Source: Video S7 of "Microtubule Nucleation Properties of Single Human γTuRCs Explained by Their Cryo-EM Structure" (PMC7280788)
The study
The authors purify the human γ-tubulin ring complex (γTuRC) from HeLa Kyoto cells, attach it to a glass surface, and follow the formation of individual microtubules by TIRF microscopy. They also determine the structure of the complex. This is a cell-free assay; no cells are in the frames.

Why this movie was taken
It is part of a set testing microtubule-associated proteins in the γTuRC assay, here TPX2. Three conditions are shown side by side: γTuRC alone (left, shown in grey, presumably the tubulin channel), γTuRC plus mGFP-TPX2 (middle), and mGFP-TPX2 without γTuRC (right). In the middle and right panels CF640R-labelled pig brain tubulin is magenta and mGFP-TPX2 is green; overlap looks white. Tubulin 10 µM, mGFP-TPX2 390 nM where present, 373 pM γTuRC used for immobilization where present. γTuRC itself is not shown in a separate colour. 33°C; time zero is 2 min after placing the sample at 33°C. Printed clock 00:00 to 20:00 (min:s); 31 frames, so about 40 s apart if evenly spaced. Scale bar 20 µm.

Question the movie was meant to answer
Does TPX2 affect microtubule nucleation from surface-bound γTuRC, and how do the three conditions compare over time?

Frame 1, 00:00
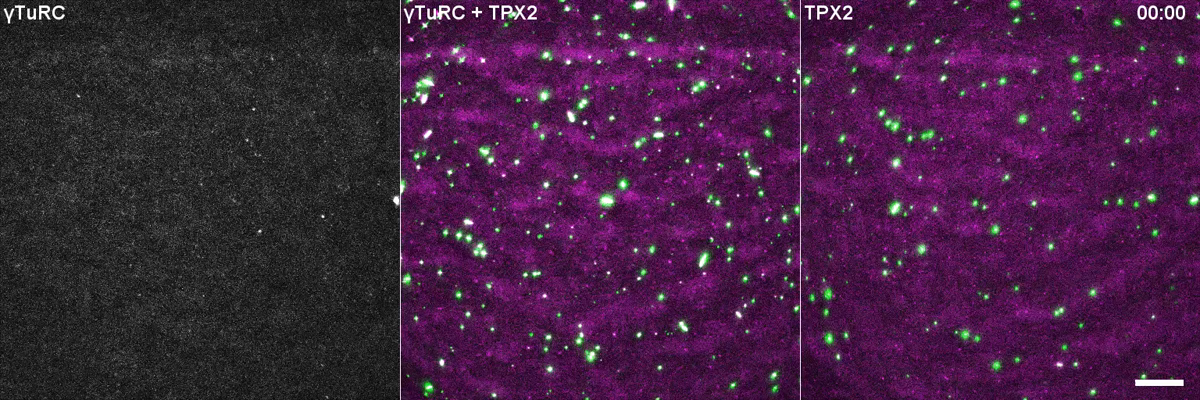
ΓTuRC is a cone of γ-tubulins and partner proteins that acts as a template: αβ-tubulin dimers bind its ring, and once enough have joined laterally to pass a critical size, a microtubule grows out with its plus end free while γTuRC caps the minus end. In other studies this start is slow and inefficient, because early tubulin assemblies usually fall apart. TPX2, a spindle protein, binds across neighbouring tubulins and stabilises lattice and early assemblies; it can also cluster with tubulin into condensates. The experiment asks whether TPX2 helps surface-bound γTuRC over this barrier, with TPX2 alone showing what it does without the template.

Two minutes into warming, γTuRC alone has produced no clear microtubules, only a few faint tubulin specks, so most complexes are probably still idle. With both proteins, nucleation seems already under way: among many TPX2 spots rich in tubulin, several are short rods a few micrometres long, probably young microtubules coated with TPX2. TPX2 alone also forms spots, but fewer, mostly round and with less tubulin, so the spots themselves do not require γTuRC. Round spots may be TPX2–tubulin clusters or microtubules too short to resolve; only elongation will tell them apart.

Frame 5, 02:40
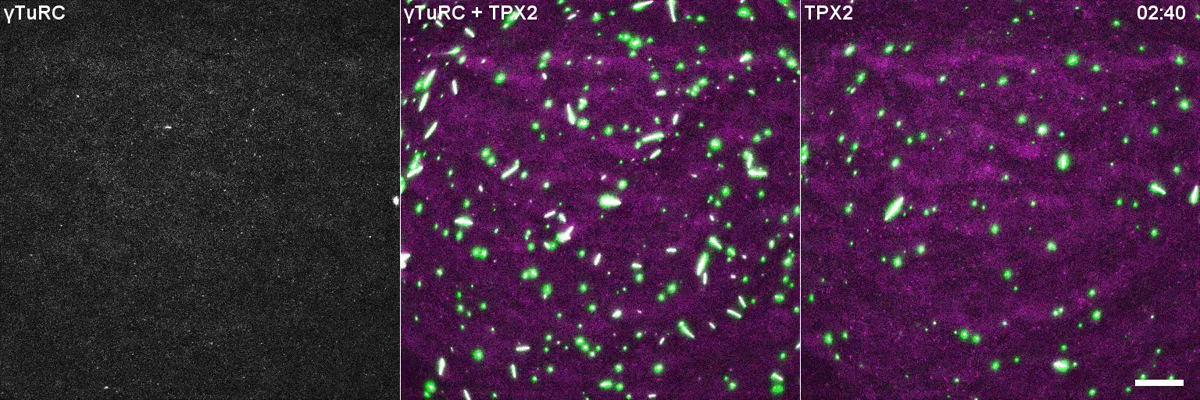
With both proteins present, tubulin is now clearly polymerising: many TPX2-coated rods lengthen steadily, at roughly 1–2 µm per minute, confirming that those seen at the start were young microtubules. In several, one end seems to stay put while the other extends, as expected if γTuRC holds the minus end and dimers add at the free plus end. New rods keep appearing between the older ones, so complexes fire one by one, as expected if each must chance past the assembly barrier.

Most round TPX2 spots do not elongate, and some brighten or enlarge, so these are probably TPX2 clusters rather than short microtubules.

γTuRC alone yields only one convincing short microtubule. TPX2 alone yields a few elongating structures, so it can support some nucleation without the template. The far larger number with both suggests that TPX2 raises γTuRC's success rate, probably by stabilising early tubulin assemblies on the ring.

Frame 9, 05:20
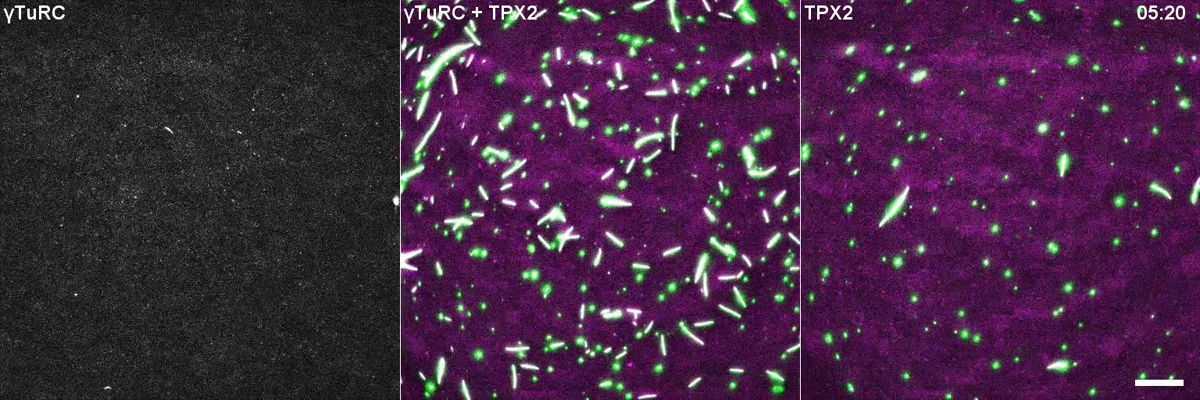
With both proteins present, γTuRCs keep firing: new short rods appear throughout the interval, and the TPX2-coated microtubules already there lengthen by roughly 1.5–2 µm per minute. None of those I can follow clearly shortens, which fits TPX2's known suppression of catastrophe [PMC5679754], though slow catastrophe could give the same result.

TPX2 also appears to gather microtubules. At the edge of the field, two separate TPX2-rich bundles are joined across a gap of about 7 µm: a thin bridge appears between 03:20 and 04:00 and has thickened into one curved bundle by 04:40. Growth at this rate cannot close that gap in 40 s, so a preformed filament probably landed across it and others were zippered on. Elsewhere several arms lengthen from one TPX2-rich focus, so a cluster may hold several microtubules, with or without γTuRC at its base.

TPX2 alone adds few new filaments. Its largest structure lengthens and tapers at both ends, suggesting a staggered bundle with no fixed minus end. γTuRC alone has only three short microtubules, about 2–4 µm long, so the contrast in nucleation number widens.

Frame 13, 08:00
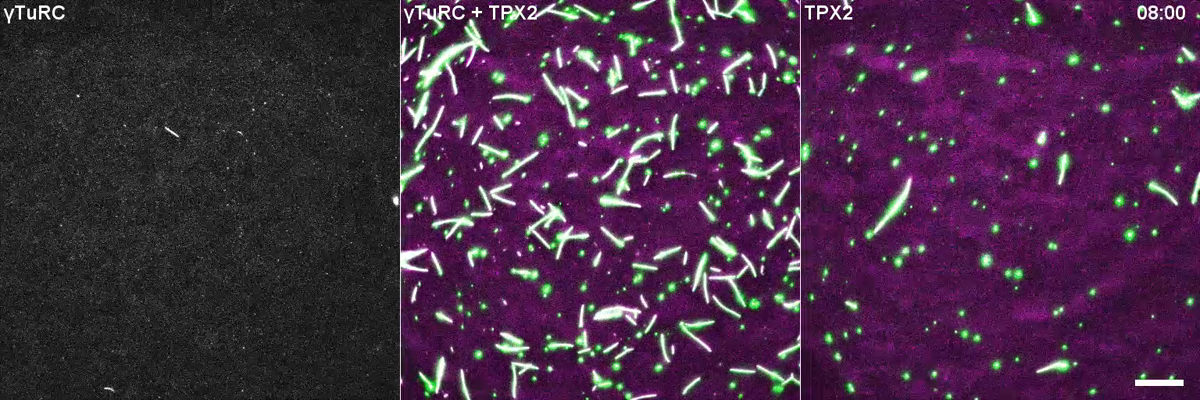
ΓTuRC with TPX2 keeps starting microtubules, and the surface is becoming crowded. New specks, richer in tubulin than in TPX2, appear between the older rods; some lengthen and become more TPX2-coated, so TPX2 probably keeps accumulating on the lattice after nucleation. Established microtubules still grow, the clearest at about 1.7–2.2 µm per minute, with no clear shortening.

Not every rod is seen to grow along the glass: a filament over 10 µm long appears between 06:00 and 06:40 with one end on a TPX2 cluster that was already sitting there. The cluster may have caught a preformed filament, or a microtubule may have grown from it up into solution and then settled. Growing rods now also meet and join, making count and length harder to read.

With γTuRC alone, the clearest microtubule grows at about 1.1 µm per minute. That is one filament, but the TPX2-coated ones are faster, so TPX2 may speed net elongation as well as raise the number of starts; the difference in number is far larger.

TPX2 alone adds few structures; a branched one at the edge appears abruptly, probably by landing. Its largest bundle extends at both ends, supporting mixed or staggered filaments.

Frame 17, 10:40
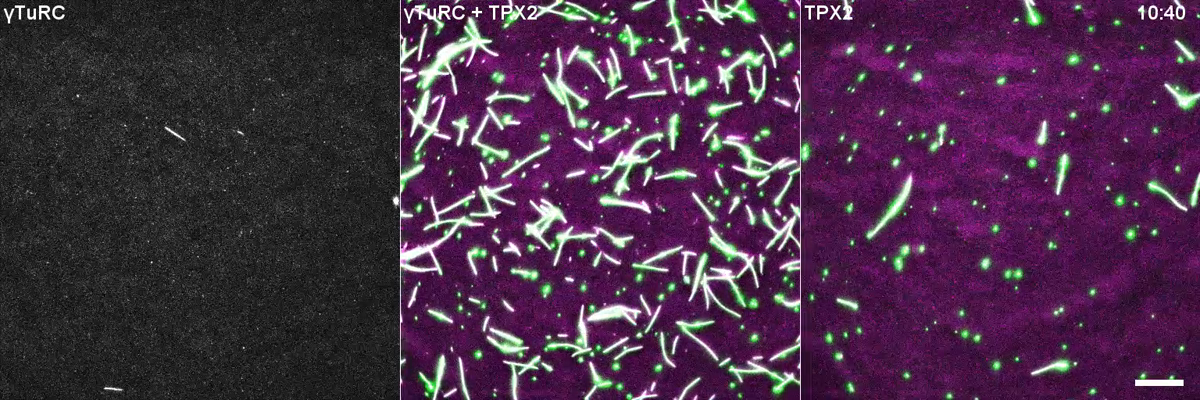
ΓTuRC with TPX2 keeps starting microtubules, although the surface is already crowded: small tubulin-rich rods still appear between older ones, and growing ends continue to advance, mostly at 1.5–2 µm per minute without clear shortening. Several new filaments carry little TPX2 at first, whereas most rods born in the first seven minutes looked coated as soon as they could be seen. One beside a tapered bundle becomes well coated within about two minutes, supporting gradual TPX2 loading. Free TPX2 is therefore probably getting scarcer as lattice accumulates.

One TPX2 cluster and a short rod appear side by side at 08:40 and are joined by 09:20; the far end then grows steadily. They may have landed together, so this need not be surface nucleation.

γTuRC alone adds no clear new microtubules, but its two longest grow at about 1.2–1.3 µm per minute, each from one end. They remain slower than most TPX2-coated ones, but only modestly, so the main effect of TPX2 is still on how many microtubules appear.

TPX2 alone gains a short rod, but most clusters remain round and apparently inactive.

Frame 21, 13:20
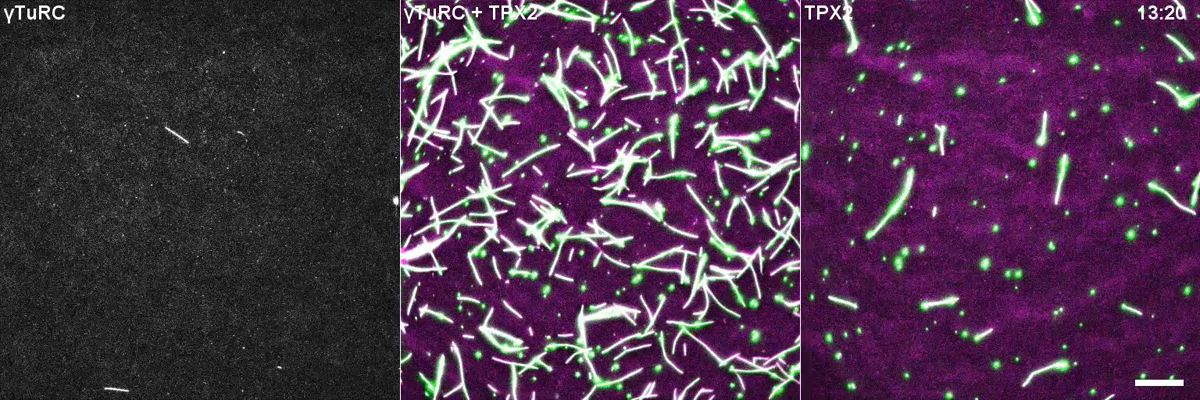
With both proteins, the microtubule network is filling in by three routes: new starts, steady growth and capture of preformed filaments. Small tubulin-rich rods still appear in the remaining gaps and lengthen gradually, as expected from γTuRCs firing late. Well-isolated microtubules gain about 4 µm, roughly 1.4–1.7 µm per minute, with one end fixed, and none I can follow clearly shortens. In contrast, filaments over 10 µm long appear complete within 40 s, one beside a TPX2-rich mass by 11:20 and others by 12:40, so they probably landed preformed.

TPX2 alone gains more filaments than before. Two, each over 10 µm long, appear within 40 s by 11:20 and by 12:00 and so probably landed, which suggests TPX2 supports some assembly in solution. A few short rods arise too and grow at about 1.5–1.9 µm per minute, also from one end only. One-ended growth therefore does not by itself prove that γTuRC holds the other end.

With γTuRC alone, the longest microtubule loses nearly 1 µm between 10:40 and 11:20, then regrows. This brief shortening holds its net gain to about 0.6 µm per minute, while the other main one grows at about 1 µm per minute. One new speck may be a late start.

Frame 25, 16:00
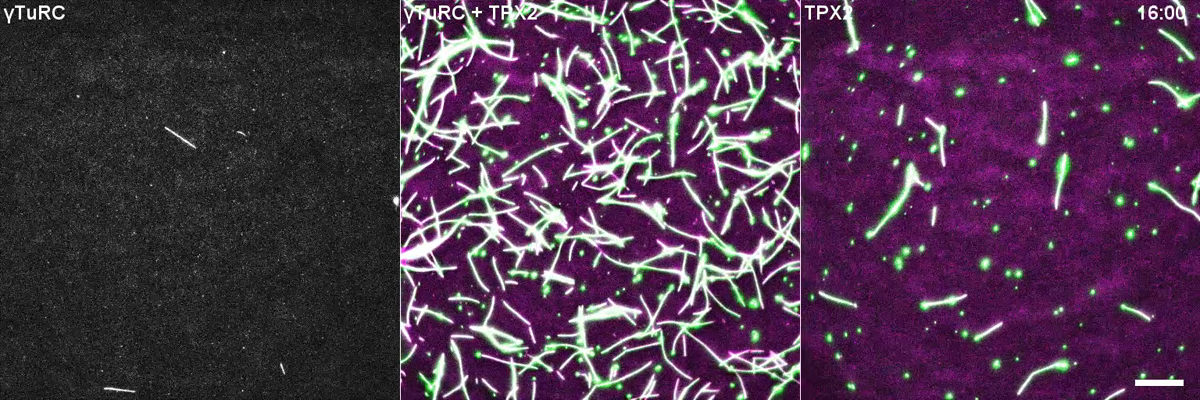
ΓTuRC alone can still start microtubules late, but rarely: last interval's new speck has become a rod of nearly 5 µm, confirming it as a microtubule. The two older ones grow from one end at about 1.1–1.4 µm per minute; the longest, which shortened last interval, now grows without interruption.

γTuRC with TPX2 continues to fire in the shrinking gaps, where several small tubulin-rich rods appear at different moments. Isolated microtubules keep one end fixed while the other advances at about 1.6–1.9 µm per minute; I see no clear shortening. Capture continues too: one short rod abruptly becomes a thick, multi-ended bundle by 14:40, and a filament over 10 µm long appears complete between 15:20 and 16:00, probably landed from solution. A tangle of filaments with little TPX2, already begun by 13:20, thickens gradually instead, so it may hold several growing microtubules.

TPX2 alone also lengthens its short rods, by 1.5–1.9 µm per minute and from one end, and its largest bundle gains a side arm at one end. Coated microtubules thus grow somewhat faster than those of γTuRC alone, with or without γTuRC. Most round clusters stay inactive, so the largest difference remains in microtubule number.

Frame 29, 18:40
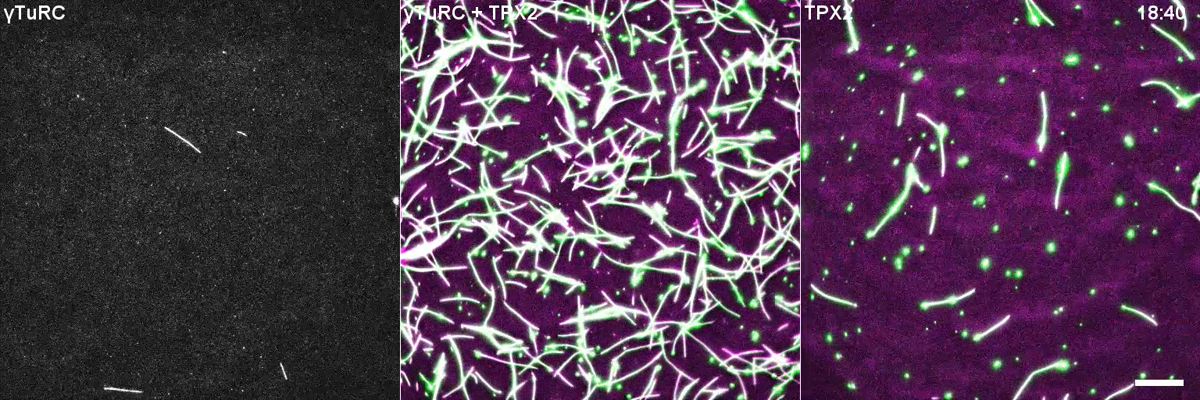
ΓTuRC with TPX2 is still starting microtubules after more than 18 minutes. In one remaining gap, a tubulin speck becomes a short rod by about 17:20 and then lengthens gradually at about 1 µm per minute, as expected from a late-firing complex; it stays poor in TPX2, as if little free TPX2 were left. Other growth is less simple. A tubulin-rich patch beside an older bundle becomes a small multi-armed cluster, and another, low in TPX2, builds up along a filament. These could be landed assemblies or several closely spaced starts. A pair of converging filaments abruptly thickens into a broad bundle between 16:40 and 17:20, so capture or zippering continues.

γTuRC alone adds no clear microtubule, but its two longest gain about 3 µm each, near 1.1 µm per minute, from one end. The late starter grows slightly more slowly.

TPX2 alone mostly extends existing filaments, roughly 1–2 µm per minute, with most round clusters inactive. One new filament appears at the tip of its largest bundle by 18:40, too long to have grown in 40 s, so it probably landed or was already growing above the surface. Continued growth in all three conditions argues that tubulin is not yet exhausted, so scarce successful starts, rather than lack of subunits, limit the two single-factor conditions.

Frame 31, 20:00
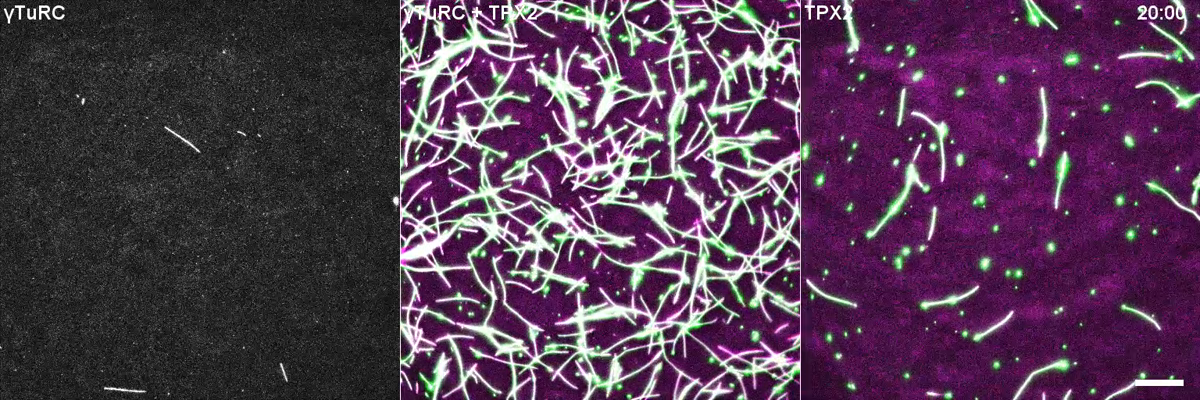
ΓTuRC with TPX2 is still starting and lengthening microtubules at 20 minutes, mostly thickening an established network. One isolated, TPX2-poor rod in a gap gains about 1.6 µm, roughly 1.2 µm per minute, and a few short rods appear between older bundles, though some specks vanish again and so were not lasting starts.

With γTuRC alone, the longest microtubule loses about 1.5 µm between 18:40 and 19:20 and regains most of it by 20:00, so it shows no net growth, while another adds about 1.5 µm. A brief loss followed by regrowth is ordinary dynamic behaviour, and it is what TPX2 suppresses in other work [PMC5679754]; none of the TPX2-bound microtubules I can follow does this, but the sample is small. Two new tubulin specks could be late starts.

TPX2 alone gains a filament over 20 µm long within 40 s, so it probably landed, while established ones still extend and most round clusters stay inactive.

By the end, both proteins together have produced far more microtubules than the two single conditions combined. TPX2 therefore probably raises γTuRC's success rate, although its capture of filaments from solution and stabilisation of existing ones must inflate or blur the count.

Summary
Each γTuRC offers a ring of γ-tubulins as a template, but tubulin must assemble past a critical size before a microtubule grows. γTuRC alone rarely succeeded: it showed no clear microtubule at 00:00, three short ones by 05:20, and three long ones plus a few short rods or specks at 20:00. The long ones grew at about 1 µm per minute, from one end, as expected if γTuRC holds the minus end. The longest briefly shortened twice, by about 1 and 1.5 µm, and regrew.

With TPX2 added, short TPX2-coated rods were already present at 00:00. Starts continued one by one to 20:00, and the rods lengthened mostly at 1.5–2 µm per minute, without clear shortening, into a dense network by 16:00. TPX2 also bundled microtubules and probably captured some formed in solution.

TPX2 alone made mostly round, inactive clusters, with a handful of filaments at 05:20 and about twenty at 20:00, growing at about 1.5–1.8 µm per minute. Because growth continued in all conditions, successful starts, rather than tubulin supply, probably limited the single-factor conditions.

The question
Partly answered. At 05:20, before crowding, γTuRC with TPX2 shows close to a hundred elongated structures, against a few in either single condition; 10:40 and 16:00 extend this gap. The excess is far more than additive, so TPX2 very probably stimulates nucleation from γTuRC here. Microtubules with TPX2 also grew about one and a half times faster than those of γTuRC alone, with or without γTuRC, so TPX2 probably helps elongation or prevents setbacks too. That cannot explain the difference in number.

The movie does not prove that each microtubule began on γTuRC, which is unlabelled. One-ended growth is not proof, because isolated rods in TPX2 alone also grew from one end. Landing, bundling, stabilisation, or TPX2 holding filaments near the glass could inflate the count. In a single-molecule study with frog γTuRC and 10–20 nM TPX2, nucleation rose only about 1.2-fold [PMC7338055], so the effect may depend on the high TPX2 (390 nM) used here. There is one field per condition, and after about 10:40 crowding prevents reliable counting.

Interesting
1. TPX2 spots are more numerous and richer in tubulin with γTuRC at 00:00. γTuRC or its nascent microtubules may recruit TPX2. Moderately sure of the difference, unsure of the cause; label γTuRC and image both proteins without tubulin, then from the moment of warming.

2. With γTuRC and TPX2, rods born in the first seven minutes are coated when first seen, but many later ones are tubulin-rich and gain TPX2 only over a few minutes, or hardly at all. Clear new rods in TPX2 alone remain coated from the start even late on. Free TPX2 is therefore probably being used up by the growing lattice. Moderate confidence, because there are few late rods and the display saturates; measure TPX2 per lattice length across TPX2 concentrations, and add TPX2 to preformed microtubules.

3. Most round clusters in TPX2 alone never produce filaments, although a few filaments do extend from clusters, and the largest bundle at first extends at both ends. TPX2–tubulin condensates can generate microtubules in other work, and lose that ability as they age [PMC6959270], so many clusters here may be inactive for such reasons. Fairly sure of the inactivity, unsure of the cause; test TPX2 mutants that do not cluster and fresh against aged clusters, and determine polarity with labelled motors or end-binding proteins.

